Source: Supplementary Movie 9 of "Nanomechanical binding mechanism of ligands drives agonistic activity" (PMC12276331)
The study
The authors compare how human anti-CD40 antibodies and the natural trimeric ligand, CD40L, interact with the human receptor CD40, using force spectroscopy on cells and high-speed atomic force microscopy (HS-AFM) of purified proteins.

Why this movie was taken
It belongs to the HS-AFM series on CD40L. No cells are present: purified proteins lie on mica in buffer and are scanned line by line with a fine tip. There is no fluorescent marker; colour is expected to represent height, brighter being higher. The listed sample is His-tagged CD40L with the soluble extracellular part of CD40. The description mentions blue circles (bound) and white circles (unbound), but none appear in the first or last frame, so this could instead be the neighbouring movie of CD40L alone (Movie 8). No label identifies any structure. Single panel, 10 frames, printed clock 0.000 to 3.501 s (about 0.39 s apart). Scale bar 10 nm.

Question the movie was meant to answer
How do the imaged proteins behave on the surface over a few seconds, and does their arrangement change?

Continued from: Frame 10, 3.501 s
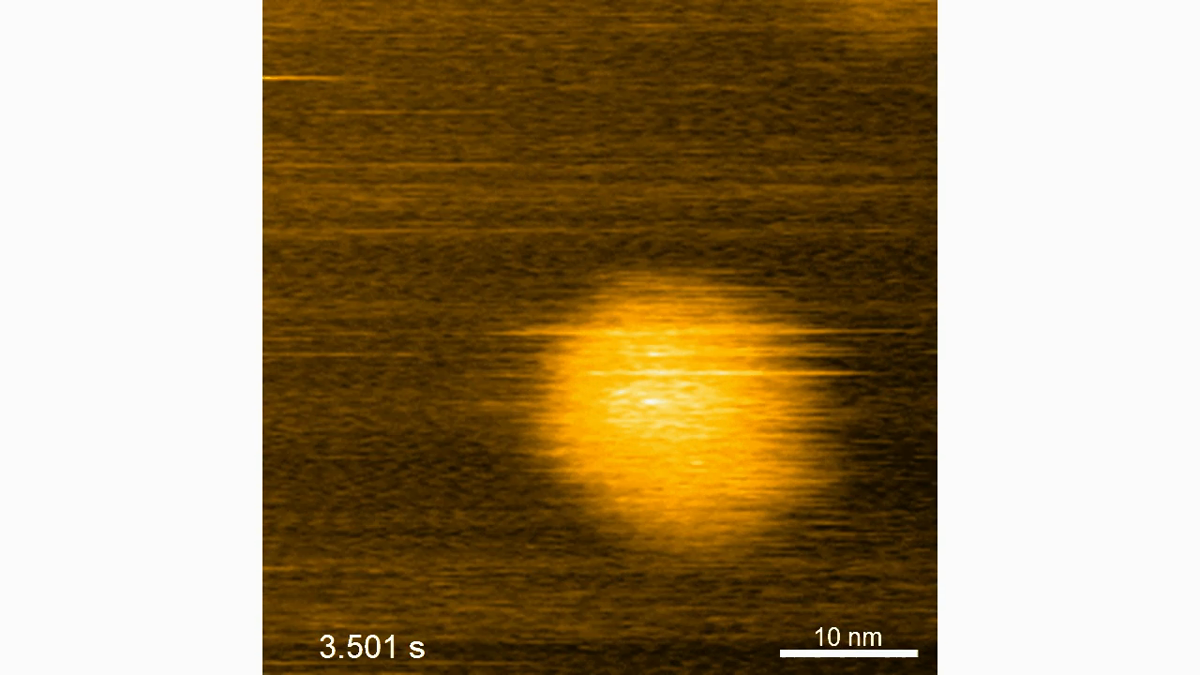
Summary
CD40L is a trimeric ligand whose three subunit interfaces can each dock one CD40 receptor; on cells, gathering receptors this way starts signalling. Here one compact particle, probably the CD40L trimer, stays attached and whole on mica for 3.5 s, shifting only 1–2 nm by the end. It images at about 20 nm, wider than the 14–15 nm typical of the authors' CD40L-only recording, so tip broadening or protein already bound leaves its composition uncertain. No docked receptor is evident through 0.778 s. At 1.167 s a low lobe 6–7 nm across, probably the first CD40 (one receptor or a small assembly), joins one flank and persists through 2.723 s, unsteadily at 1.945 and 2.723 s. Low material flickers on the roughly opposite flank from 1.556 to 2.334 s and is coherent, and marked bound, only at 1.945 s. By 3.112 s the first lobe has gone too, and at 3.501 s the particle again lacks a clear receptor.

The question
Partly answered. The central particle keeps its integrity and, within 1–2 nm, its place, while its surroundings change: no lobe through 0.778 s, one from 1.167 s, two marked sites at 1.945 s, one at 2.334 and 2.723 s, and none at 3.112 and 3.501 s. This best fits CD40 docking and leaving reversibly, with the first contact spanning about 1.6–2.3 s and the second under about 0.8 s. The first event is reasonably clear: no particle measured in the CD40L-only recording shows such a lobe on the flank the tip climbs. The second lies on the flank the tip leaves, where CD40L alone sometimes trails similar tails, so it depends largely on the authors' label. Molecular identities are not resolved, arrivals and departures fall between scans, and one particle cannot give rates.

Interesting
The first lobe breaks up at 1.945 s, recovers, then fades at 2.723 s before disappearing. A docked receptor may pass through a loosely held state, although tip tracking could mimic this. Moderate-to-low confidence. Faster scans at several tip forces, with a binding-deficient CD40 mutant as control, would test it.

The second site empties while the first stays occupied, and no third lobe is seen. In the authors' companion recording (Movie 10), one marked site is likewise lost while another stays marked bound through seven scans. Sites may exchange receptors independently, or adsorption to mica may hinder some grooves. Low confidence, from few events. Occupancy statistics over many trimers, different CD40 concentrations and scans in both directions would separate these and remove the late-landing doubt.

Low material at the far corner is present in every scan and advances at 0.778 and 2.334 s without joining the trimer, so it could be a weakly tethered protein rather than a series of free receptors. A separate, taller patch appears along the same border at 1.167 s, leaves a trace at 1.556 s and is gone at 1.945 s; it could have supplied the second contact, but its path was not imaged. Moderate confidence that the corner material persists, low on either identity. A wider scan area, compared with CD40-only and CD40L-only samples, would help identify both.

